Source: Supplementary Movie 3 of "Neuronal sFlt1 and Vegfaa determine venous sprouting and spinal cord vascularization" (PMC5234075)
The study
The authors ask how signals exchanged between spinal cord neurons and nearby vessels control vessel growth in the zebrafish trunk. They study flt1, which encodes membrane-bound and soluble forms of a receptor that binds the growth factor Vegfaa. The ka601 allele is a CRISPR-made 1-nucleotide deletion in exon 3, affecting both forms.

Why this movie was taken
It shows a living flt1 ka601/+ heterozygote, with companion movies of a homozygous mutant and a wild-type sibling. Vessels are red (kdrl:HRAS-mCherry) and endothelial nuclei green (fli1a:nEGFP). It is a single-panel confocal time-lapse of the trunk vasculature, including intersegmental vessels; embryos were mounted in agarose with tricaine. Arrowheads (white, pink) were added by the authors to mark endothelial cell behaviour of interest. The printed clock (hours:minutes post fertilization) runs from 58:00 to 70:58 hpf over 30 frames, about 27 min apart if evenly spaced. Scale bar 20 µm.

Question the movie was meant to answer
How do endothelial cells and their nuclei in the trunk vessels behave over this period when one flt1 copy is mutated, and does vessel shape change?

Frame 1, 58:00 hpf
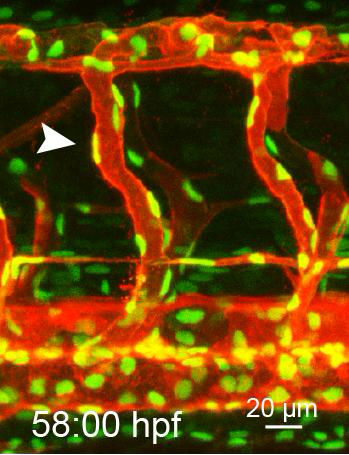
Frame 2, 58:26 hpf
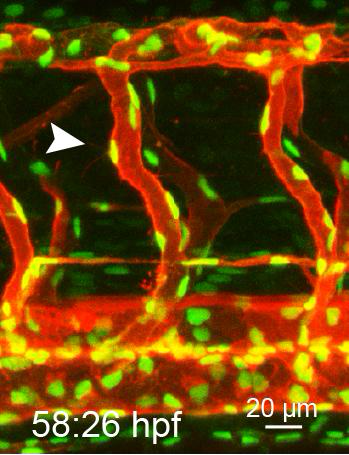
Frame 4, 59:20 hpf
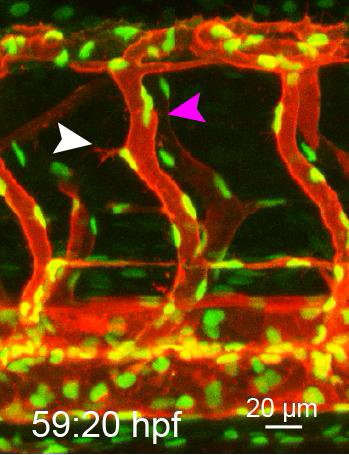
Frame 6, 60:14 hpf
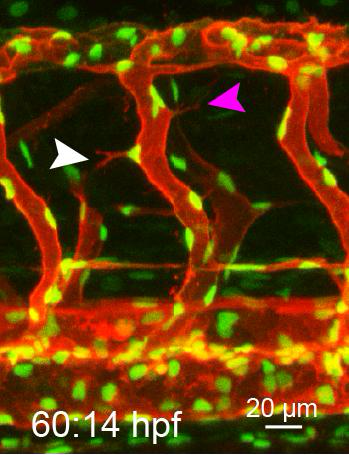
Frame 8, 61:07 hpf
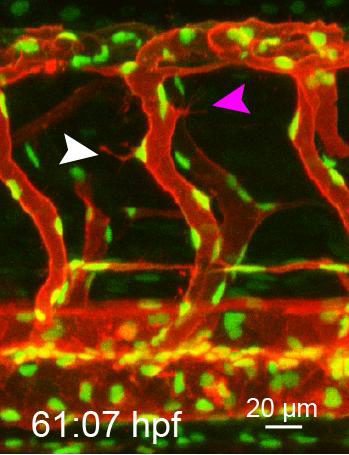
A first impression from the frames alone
A deep oblique vessel, possibly an ectopic branch, is present from the start and seems to gain a limb toward the first cell's sprout. A faint HRAS-mCherry tube slants across the spinal cord region from 58:00, opposite to the slant of the dorsal part of the intersegmental vessels. From about 62:28-64:15 a finer descending limb becomes visible, first as dots and then as a fairly continuous arch bending ventrally toward the place where the first cell's protrusion ends. The notes conclude that the marked vessel gained no branch, but this could be an established branch, or one still growing, on the deeper or opposite side. If so, the heterozygote does not fully suppress stable branching, and the first sprout may have been probing toward a partner. It is faint, and a change in the imaged depth could reveal it; some deep nuclei fade at about 61:34-62:55, so depth is not constant.

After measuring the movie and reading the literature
The faint "extra vessel" stays put; fish moves
A faint red tube that looked like an extra branch near the spinal cord stays almost still along the body axis while all 63 tracked tissue spots slide past it, so it is probably a fibre or debris outside the moving fish, although its depth could not be checked.

Two limits come first. No z-stack is available, so the depth of this structure is untested. And the check that its thin limb was there from the start did not succeed: at frame 1 the limb's later position lies over a far-side vessel and is dimmer than the limb is later.

The first reader saw a faint tube crossing the spinal cord region and suspected an ectopic branch gaining a limb toward the first cell's sprout. The tube is real in the pixels, about 7 um wide and longer than one segment, with a descending limb and a bright spur.

Its movement argues against a vessel. From frame 5 to 30, all 63 of 63 tracked green spots at y<400 move 24-70 px along the body axis, median 52 px, about 29 um; 88 other detections failed the quality rule. Near and far segmental vessels and the cardinal vein move 49-58 px. The tube's spur moves 3 px, and a speckle on it moves 1 px between frames 1 and 12. In kymographs the tube runs straight while vessels and nuclei slant. Vessels of both sides move alike, which makes parallax from a turning embryo unlikely. The tube has no clear nucleus in 4 of 5 sampled frames from frame 12 on and no visible junction where it passes the left vessel.

The limb does not lengthen once visible: its position is fixed in frames 14-30. In frames 3-9 it is wholly masked by the marked vessel, and it clears in frames 10-16 as that vessel slides away. This accounts for its appearance then, but not for frame 1.

The best explanation is a fluorescent fibre or debris outside the moving tissue, about 70%. That identity is inferred. Against it, the tube rises about 12 px while dorsal spots rise 15 px, and the sprout and limb end overlap in projection. A skin, nerve or muscle element is possible; a vessel is unlikely.

No similar tube is seen in the 2 other movies opened, one embryo each. The source paper already shows a few sprouts in heterozygotes (Figs 2n,o and 8g,i), fewer than in homozygotes, and nothing read or viewed mentions this tube. In this movie it should not be counted as a heterozygote branch or taken as the sprout's target.

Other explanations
(a) Non-vascular part of the embryo (skin element, nerve, mosaic muscle fibre), about 0.18. FOR: rises with dorsal tissue; fibre-like. AGAINST: an anchored structure should share the axial shift seen in 63 of 63 spots; skin and nerve were not specifically labelled or tracked. (b) Established ectopic or contralateral vessel, limb only uncovered, about 0.06. FOR: red at spinal-cord level; limb end meets the sprout in projection. AGAINST: not moving with vessels of either side, no clear nucleus, no junction. (c) Vessel whose limb grew before f14, about 0.04. FOR: not seen at f1. AGAINST: as (b), and no growth in f14-f30. (d) Depth or focus change revealing part of the limb between f1 and f10: could coexist with any of these and would account for f1; untested.

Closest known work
PMC5234075 (source, opened) is nearest: real ectopic venous branches at neural-tube level and a few sprouts in heterozygotes; those are bright, attached to vessels and move with the trunk. PMC5123865 (passages read): sflt1 mutants with venous over-sprouting around the spinal cord; no static tube in those passages. PMC13096779 (passages read): tail freed from agarose to permit growth; relevant to tissue moving against its mount, different stage. PMC6336715 (search abstract only): fluorescent artefacts confounding labelled fibres. Nothing biological is left as new.

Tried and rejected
Whole-patch matching of the tube was unreliable (r about 0.65-0.8, occasional jumps), replaced by dot, speckle, column profiles and kymographs. The dot track before f5 is invalid because the dot is then masked. Column centres at x=80-115 are contaminated in many frames. Bleaching comparison inconclusive: the marked-vessel signal falls, the far-side one does not. The limb was sought in f1 to prove that it pre-existed and was not found at late brightness. My first report took it that every spot above the caption was counted correctly by eye; recounted as 63 of 63, with 88 detections dropped.

